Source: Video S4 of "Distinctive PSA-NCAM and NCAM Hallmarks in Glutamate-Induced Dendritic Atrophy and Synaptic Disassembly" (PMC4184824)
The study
The authors expose cultured rat hippocampal neurons briefly to a low concentration of glutamate and examine, over the following hours, their dendrites, synaptic markers and the cell adhesion molecule NCAM and its polysialylated form, PSA-NCAM.

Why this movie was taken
It follows the projections of living neurons after glutamate; Video S3 is the matching control. Embryonic rat hippocampal neurons were transfected with GFP at 7 days in vitro. At 12–13 days they received 5 µM glutamate for 3 minutes, were washed, and filming began 2 h later. GFP serves as a cytoplasmic label, shown here as white on black; it does not mark a particular structure or synapse. Single panel. Each image is a single confocal optical section through the plane of the neurites (60× oil objective, 1.7 digital zoom, 37°C, 5% CO2). Images were taken every 5 min for 3 h, about 2 to 5 h after glutamate; the last frame is labelled 5 h. The file has about 23 distinct images, so not every time point may be included, and images are held for many frames. No scale bar is visible in the first or last frame.

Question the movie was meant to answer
Does the appearance of the GFP-filled projections change in the hours after glutamate, and if so how and when?

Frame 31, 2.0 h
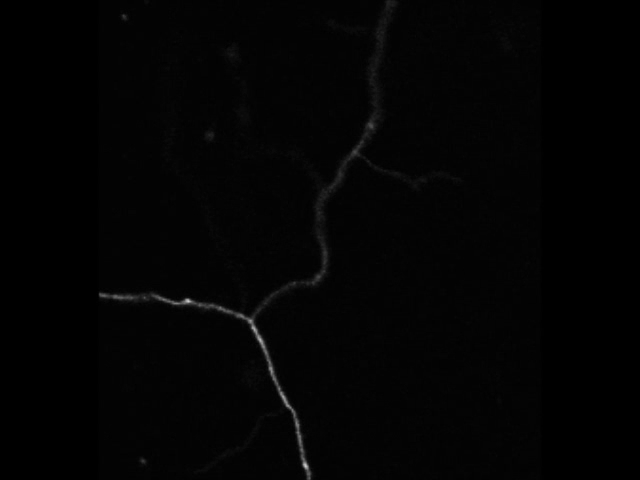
These are neurites of a living hippocampal neuron, about two weeks in culture, an age when such neurons are extending branches and building synapses. Soluble GFP fills the cytoplasm, so it reports the shape and continuity of each process but not its synapses, adhesion molecules or calcium. Microtubules and neurofilaments normally hold a neurite's calibre, actin drives its fine protrusions, ion pumps keep its volume steady, and adhesion molecules such as NCAM anchor it, with polysialic acid loosening that grip.

From other work, low-micromolar glutamate is enough to open NMDA receptors, and the resulting calcium entry can reshape the cytoskeleton; strong exposure makes dendrites swell into beads. The experiment asks whether a brief, mild pulse leaves a delayed effect.

Two hours after washout, the processes look intact: the main shafts run unbroken through a three-way junction, with mostly smooth outlines, a few thin side branches and only an isolated bright thickening or two, so there is no widespread beading or fragmentation. The wider, dimmer process may be a dendrite lying partly out of the optical section, but shape alone cannot settle its identity. Without a pre-glutamate frame, earlier, already recovered changes remain possible.

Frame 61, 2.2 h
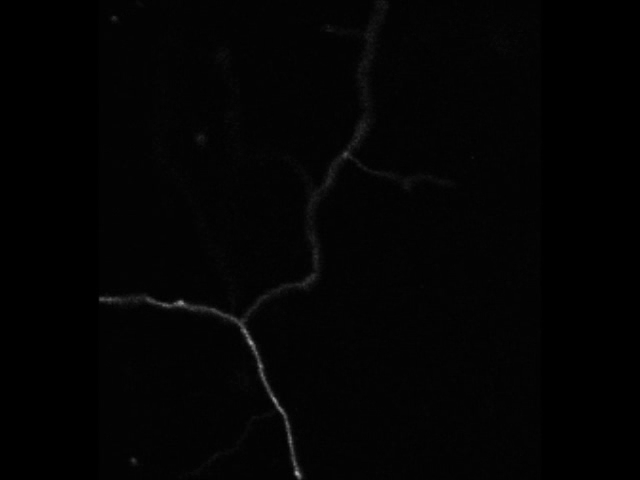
The neurites are holding their form: 20 minutes into filming by the movie's clock, the shafts remain continuous through the three-way junction, and the thin side branches are still attached at the same places. The whole arbor and the scattered debris have moved together by a similar amount, so this is stage drift rather than neurites crawling or losing adhesion.

The small thickening on one arm of the junction persists without visible neighbours forming. All the shafts dim together by about 15% and look slightly broader, which points to a small focus change or bleaching rather than GFP leaving any one process. The bright spot on the wider process fades by about a third, more than the process itself, so some local GFP redistribution there is possible, although a spot lying partly out of the section would also be hit hardest by a focus change.

The cytoskeleton and volume control are therefore probably still keeping calibre steady more than two hours after the pulse. If glutamate has started signalling that will alter these processes, or has already changed surface NCAM or its polysialic acid, cytoplasmic GFP does not reveal it yet.

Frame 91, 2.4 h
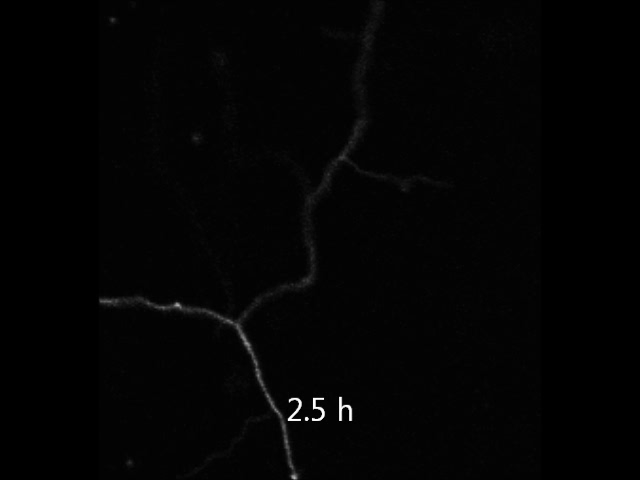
Half an hour into filming, at 2.5 h by the movie's own clock, the neurites still show no delayed response in their shafts. The three shafts remain continuous and keep their calibre and bends, and the existing side branches hold their attachment points, so microtubule support and volume control are probably still intact. In other cultured neurons, stronger NMDA receptor stimulation beads dendrites within about 10 minutes (PMC4889853), so a stable arbor this late fits a mild pulse, though any later effect would have to develop through slower signalling.

The first small change is a faint stub, two or three shaft widths long, that now stands out from the left arm just beside the junction. The shafts are no sharper than before, so focus alone does not explain it; it is probably an actin-driven protrusion, which normal neurites also make.

The thickening on the left arm looks slightly more compact but stays in the same place and remains solitary. It could be a stable varicosity, perhaps holding an organelle, rather than the start of beading. The short side branch high on the wider process has dimmed, along with its surroundings, so a small focus shift explains this better than retraction.

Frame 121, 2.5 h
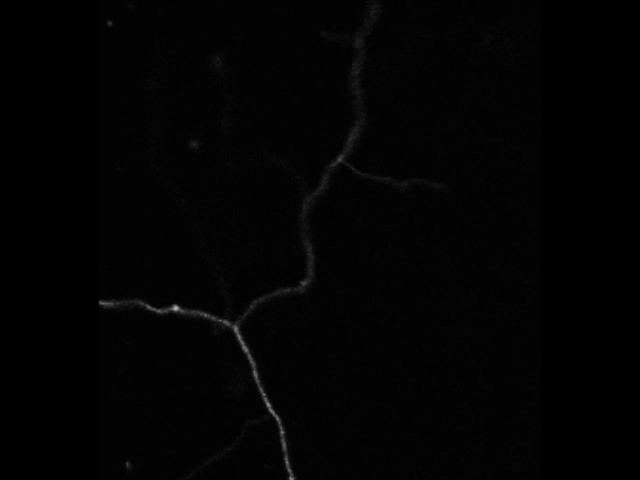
The neuron keeps its arbor intact at about 2 h 40 by the movie's clock, while its finer parts make small adjustments. The main shafts stay continuous and similar in calibre. The faint stub beside the junction persists without reaching farther, which favours a real protrusion over a one-image flicker. The thin branch off the lower arm looks straighter, and the small bump along the long side branch is less distinct. Actin turnover and slight changes in tension or adhesion could cause such shifts, which are normal in living neurites, so they need not be a response to glutamate.

A small bright point now stands out at the bend of the wider process. It may be a short protrusion or a local pocket of cytoplasm coming into the section, and one image cannot decide. With the solitary varicosity still in place, this does not amount to beading.

The short branch high on the wider process is clearer again and the shafts look slightly sharper, which supports the earlier view that it dimmed through focus and had not retracted.

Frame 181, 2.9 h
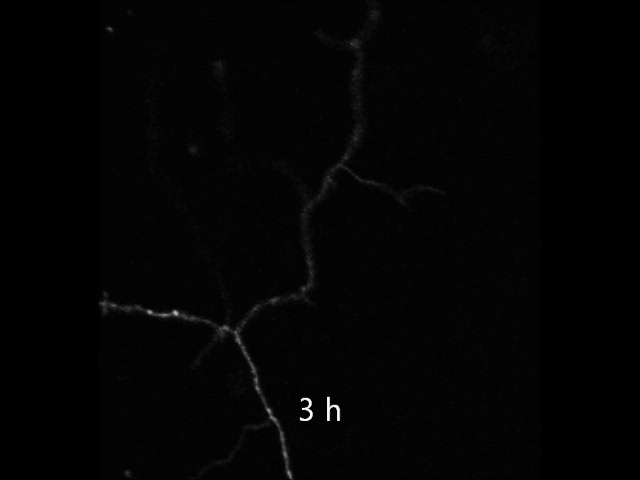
The neuron is remodelling its fine structure while its main shafts stay continuous. Between about 2 h 40 and 3 h on the movie's clock, the stub beside the junction thickens and then lengthens about fourfold into a thin process roughly ten shaft widths long. The long side branch has a short twig where its bump was, and the bright point at the bend now carries a spur, favouring a protrusion over a pocket of cytoplasm. Short projections also flank the far end of the left arm.

Local actin polymerization probably pushes these out like filopodia, and looser adhesion could help, though GFP shows neither. A slight focus shift may reveal some existing protrusions, but the stepwise lengthening at the junction argues for real growth.

The varicosity on the left arm is no longer solitary: a second has appeared nearby. GFP also becomes less even along all three arms, most clearly on the right-hand one, although the shafts hardly narrow. Cytoplasm may be starting to redistribute, but two spots on an unbroken shaft are not fragmentation.

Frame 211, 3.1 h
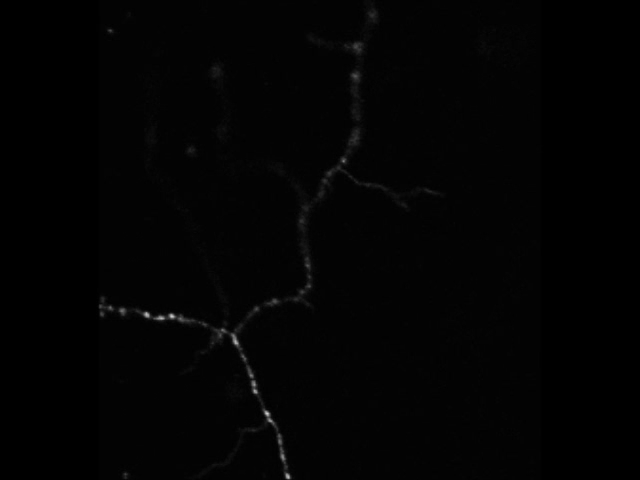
The neuron's shafts have begun to bead. In a single 10-minute step after the 3 h mark, all three arms of the junction and the wider process start to divide into GFP-rich swellings joined by thinner, dimmer segments; the left and lower arms are furthest on, while parts of the wider process are still nearly even. A focus shift could sharpen existing texture, but it would not readily make swellings alternate with narrowings along every shaft.

Total GFP along each arm hardly changes, so cytoplasm is being redistributed within the shafts, probably squeezed into varicosities as microtubule support fails locally or ion and water balance slips. In other work, microtubule disruption causes axon beading (PMC11706780), and excitotoxic dendritic beading needs chloride and water entry (PMC12502544). Calcium overload or calpain could act upstream, but GFP cannot tell these apart. The near-simultaneous onset suggests a shared trigger, and the unevenness in the last image now looks like its start.

The beads still connect, so this is not clear fragmentation. The fine branches remain attached, and the thin process beside the junction reaches slightly farther, so protrusion continues. The matching control's main shaft stays even throughout the same three hours of imaging, which makes phototoxicity less likely, though it is one field and its light dose is not stated.

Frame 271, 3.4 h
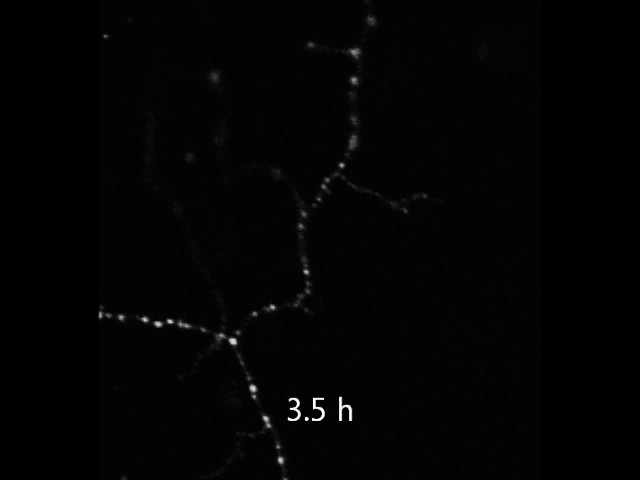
The neuron's beading is deepening: cytoplasm gathers into rounder, more separate varicosities while the shaft between them thins. By 3.5 h on the movie's clock a prominent swelling sits at the three-way junction, and elongated bright stretches on the lower arm have condensed into compact beads. Much of this happens early in the interval, then the same beads sharpen nearly in place, so local collapse of calibre fits better than cargo travelling along the shaft.

Probably the weakened cytoskeleton no longer resists membrane tension, which favours a string of pearls, and osmotic swelling could add to this. Some links, notably beside the junction, are now barely detectable, but a thin neck holding little GFP would look the same as a break.

Fine branches are now affected too: they turn dim and granular, and the short upper branch ends in a bulb. The process beside the junction no longer clearly lengthens, so the earlier protrusion has probably stalled.

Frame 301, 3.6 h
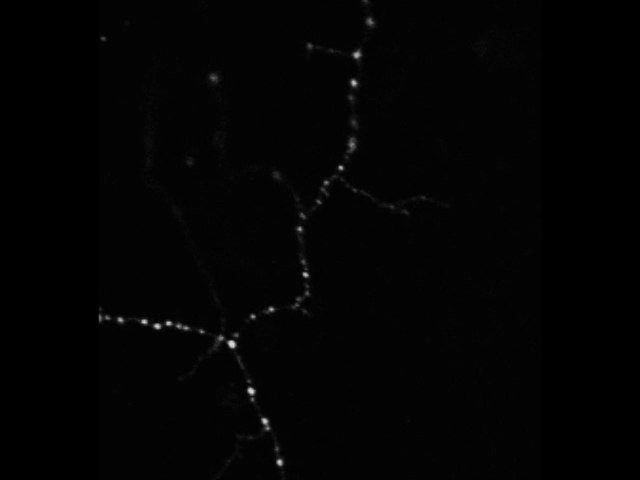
The neuron's beading has settled into a slower phase: the same varicosities persist at almost the same spacing, and several round up further, most clearly at the junction and along the lower arm. Few new beads form, so the steep collapse of calibre seems largely over along these shafts. Membrane tension is probably still rounding cytoplasm already trapped in the swellings, though slightly sharper focus could add to their brightness.

Thin threads still join most beads on the left and lower arms, and a faint thread can also be followed from the junction, past a small bead, to the right-hand arm. This favours narrow necks over breaks. Large swellings are not shrinking back, so volume and cytoskeletal control have not recovered.

The fine branches remain attached, and the process beside the junction keeps its reach, so it has stalled without retracting. Its clearer outline, like that of the long side branch, suggests that focus caused part of the earlier dimming.

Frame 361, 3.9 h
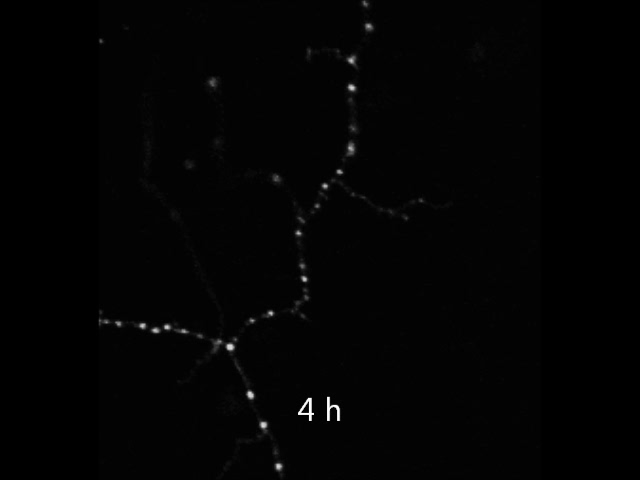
The neuron stays beaded at 4 h by the movie's clock, with no return to even calibre, and the changes are now local. Beside some large varicosities on the lower arm, small satellite swellings fade by roughly half while the large ones hold or gain GFP, and two neighbouring beads on the left arm become one elongated swelling. This looks like coarsening: tension probably drives cytoplasm from small beads into larger ones through the necks, although a slight focus change could hide the smallest. Such exchange would require open connections, and a faint thread still bridges the junction and the right-hand arm, favouring a neck over a break there.

A dimmer branch curving off the wider process, lying partly out of the section, has also gathered much of its visible GFP into one bright swelling, so beading is not limited to the sharpest shafts.

The short upper branch changes late in the interval. It goes from nearly straight to kinked, its end bulb gives way to a short crosspiece, and the bead at its base becomes angular and shifts toward the branch. Altered tension, or local actin activity with changed adhesion, could do this, so fine protrusions still move on a beaded shaft. The process beside the junction keeps its reach.

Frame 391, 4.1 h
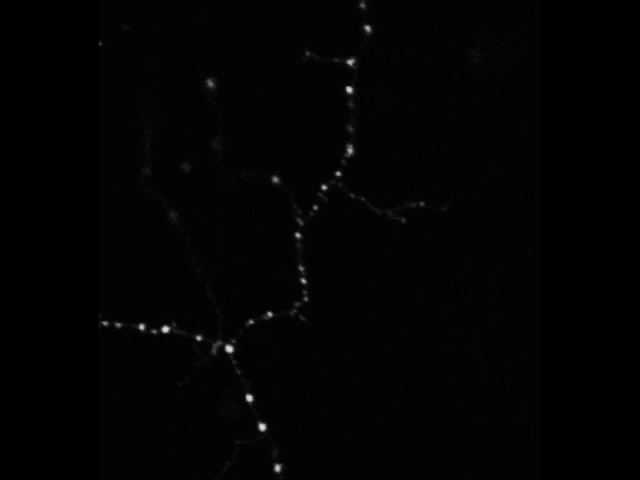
The neuron's beads are now coarsening clearly by about 4 h 10, with some varicosities growing at their neighbours' expense. On the left arm, one bright bead loses more than half its GFP while the one beside it gains about 60%, and an elongated swelling nearer the junction empties as the next bead becomes rounder and more than doubles. Total GFP along the arm falls only about 4%, and a focus change would hardly produce such opposite changes side by side. Membrane tension probably drives cytoplasm through the necks into the larger beads, so at least some of these connections are likely still open.

The lower arm's link beside the junction breaks into tiny beads on a fainter thread, suggesting that thin necks are also becoming unstable. The link to the right-hand arm is patchier.

The process beside the junction still shows its distant tip, but its middle falls to background and GFP gathers into a hooked stub at its base. It has thinned or lost cytoplasm midway rather than retracted from the tip; a very fine neck could remain. The short upper branch straightens and its crosspiece is replaced by a small tip bulb, so its earlier kink was transient.

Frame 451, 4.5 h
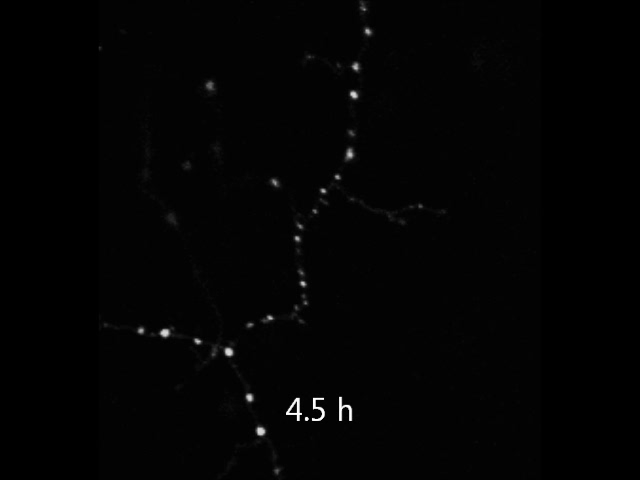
The neuron keeps coarsening its beads through 4.5 h by the movie's clock, leaving fewer, dominant varicosities and longer thin stretches. On the left arm the two outermost beads and a satellite empty first, leaving a fine thread; then the next bead begins to shrink, while the dominant bead beside it gains about 30%. The outermost visible bead on the lower arm also collapses late, while its large neighbour gains about a quarter. Each arm keeps roughly 90% of its GFP, so most of the emptied cytoplasm stays within the arm. Faint structures dim overall, perhaps from focus or bleaching, but that would not make neighbouring beads change in opposite directions. Tension-driven flow through open necks remains the likeliest cause, although some GFP could also leave the field.

The tiny beads beside the junction smooth back into a faint thread, so that neck has not visibly broken up. The last trace of a thread between the junction and the right-hand arm, however, falls almost to background by 4.5 h; it has either broken or become too thin to hold visible GFP.

Two beads on the wider process shift sideways together, straightening that stretch, while the short upper branch bows and nearly fades at its base. Shaft tension with weakened adhesion could do this, but GFP cannot show NCAM's part. Even calibre has not returned.

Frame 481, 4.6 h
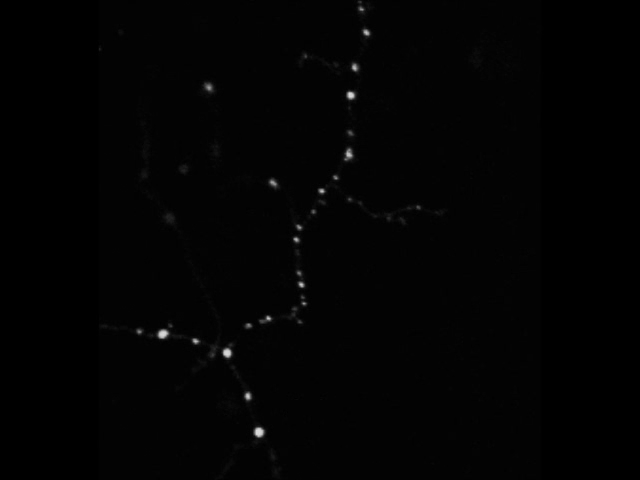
The neuron continues to coarsen its beads on both the left and lower arms. On the lower arm the outermost varicosity, already shrunken, flattens into a faint streak and the middle bead loses about a third of its GFP, while the large bead between them gains nearly a fifth. On the left arm the outer bead loses more than 40% and the one toward the junction about a tenth, as the dominant bead between them enlarges. Gain beside loss again fits tension-driven flow through open necks, although some GFP from the outermost lower bead could have left the field or the focal plane.

The tiny satellite beside the dominant left bead now sits farther from the shaft. It may be a bulb on a thin protrusion or a small bleb; any stalk is too faint to see.

Along the wider process and right-hand arm, bead spacing barely changes, although the small bead at the base of the long side branch starts to fade, so coarsening is uneven across the arbor. The process beside the junction still shows a faint far end beyond its gap, and no thread can be made out to the right-hand arm. Nothing shows calibre recovering.

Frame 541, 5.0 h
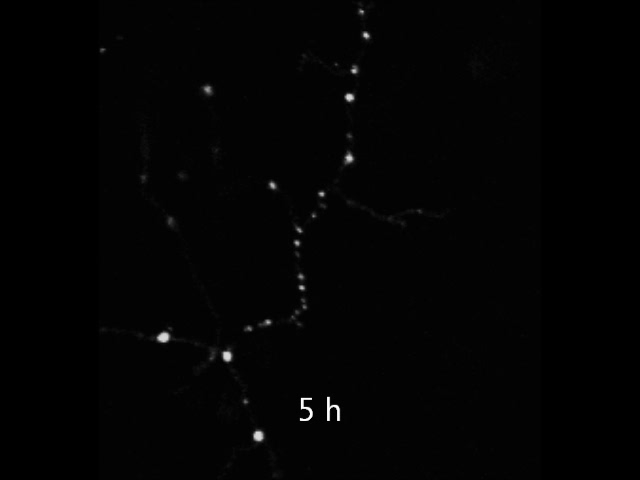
The neuron ends the movie, at 5 h, still beaded and still coarsening. On the left arm the outermost bead empties first, then the one toward the junction shrinks and vanishes, while the dominant bead between them gains about a third and sits on a thin, visible thread; total GFP along the arm does not change. On the lower arm the middle bead shrinks by about two thirds between the junction bead and a large outer bead, which both grow. Gains matched to neighbours' losses again point to tension-driven flow through open necks.

The long side branch loses its small beads and becomes a smoother, dimmer thread, as a small bead near its base on the wider process fades. Because the parent shaft stays beaded, this is probably draining or slight defocus, not recovery of calibre. The process beside the junction is a blunt stub with a faint remnant beyond a gap, and the link to the right-hand arm shows no visible GFP.

Large beads retain soluble GFP, so their membranes have probably not ruptured. The projections thus put out a first stub at about 2.5 h, extended fine protrusions by 3 h, then beaded without visible recovery. The matching control's main shaft stays even over the same hours, so this delayed course fits a slow response to glutamate, although one field per condition cannot prove it.

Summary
A neurite keeps its calibre through microtubules, neurofilaments and volume control, while actin drives its fine protrusions. From other work, mild glutamate can open NMDA receptors, and the calcium that enters can disturb these systems. Two hours after the pulse, this neuron's shafts were continuous and mostly smooth, and they stayed so past 2.5 h. A stub appeared beside the junction at about 2.5 h and grew into a thin process by 3 h, as side branches also put out fine protrusions; it stopped lengthening soon after 3.1 h. Just past 3 h, all the main shafts in view began beading within one 10-minute step, and chains were complete by about 3.3 h. Total GFP along the left and lower arms hardly changed, so cytoplasm was redistributed, probably because weakened cytoskeletal support let membrane tension or swelling reshape the shafts. Microtubule disruption is known to cause axon beading (PMC11706780), and water and chloride entry to be needed for excitotoxic dendritic beading (PMC12502544). From about 4 h, beads coarsened: some enlarged while neighbours emptied, which fits flow through open necks and continued to the last image. By 5 h, the left and lower arms were dominated by a few large beads, and the upper wider process had also coarsened, while its middle stretch kept about ten smaller ones. Even calibre never returned. Large beads kept soluble GFP, so their membranes probably had not ruptured.

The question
The projections do change, after a delay. Shafts are intact at 2.0 and 2.5 h, chains of varicosities by the movie's 3.5 h mark, coarser just past 4 h, and reduced to a few dominant beads on two arms at 5 h. Focus shifts cannot explain alternating swellings and narrowings, or neighbouring beads changing in opposite directions. In the control, Video S3, the main shaft shows no rise in unevenness over the same three hours, although a thin process beside it gathers a few shifting clumps. Isolated swellings are therefore not specific to glutamate, but arbor-wide beading is seen only after it, and ordinary imaging damage becomes less likely. With one field per condition and no stated light dose, the link to glutamate is supported rather than proved. The movie answers how only partly: the thread to the right-hand arm is lost from view by 4.5 h, but a neck too thin to show GFP would look the same as a break, and GFP reports neither mechanism nor NCAM. In cultured cortical neurons, beads formed by 10 minutes of NMDA persist at 60 minutes after washout and are reported gone by 120 minutes (PMC4889853), so an earlier, recovered episode before filming remains possible.

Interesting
1. The dominant left-arm bead at 5 h can be followed image by image back to the solitary varicosity at 2.0 h. It lost prominence while neighbours formed near 3.3 h and regrew from 4 h. The other two dominant beads, at the junction and on the lower arm, had no clear precursor before about 3 h, so seeding by old varicosities, perhaps holding mitochondria, fits only one of three. Lineage: fairly sure; cause: a guess. Test by imaging mitochondria and microtubules with GFP and mapping many arbors before and after beading.

2. Coarsening differs along the same arbor. On the left and lower arms and the upper wider process, about half the swellings disappear from 3.5 to 5 h and a few grow strongly, while the middle of the wider process and the right-hand arm change little. Neck width, residual cytoskeleton or adhesion could set the rate. Pattern: fairly sure; cause: unsure. Test by photobleaching single beads to measure exchange through necks, and by stabilizing microtubules or removing polysialic acid with endoneuraminidase.

3. The protrusion beside the junction began about half an hour before the shafts beaded, reached roughly ten shaft widths, and stopped when beading set in; later its middle lost visible GFP while its tip stayed in place. An early actin response or looser adhesion could precede cytoskeletal failure, or the timing could be coincidence. Growth: fairly sure, since the shafts were no sharper when it appeared; link to beading: weak. Test with z-stacks of an actin reporter and a calcium sensor, with and without glutamate or NMDA receptor block.

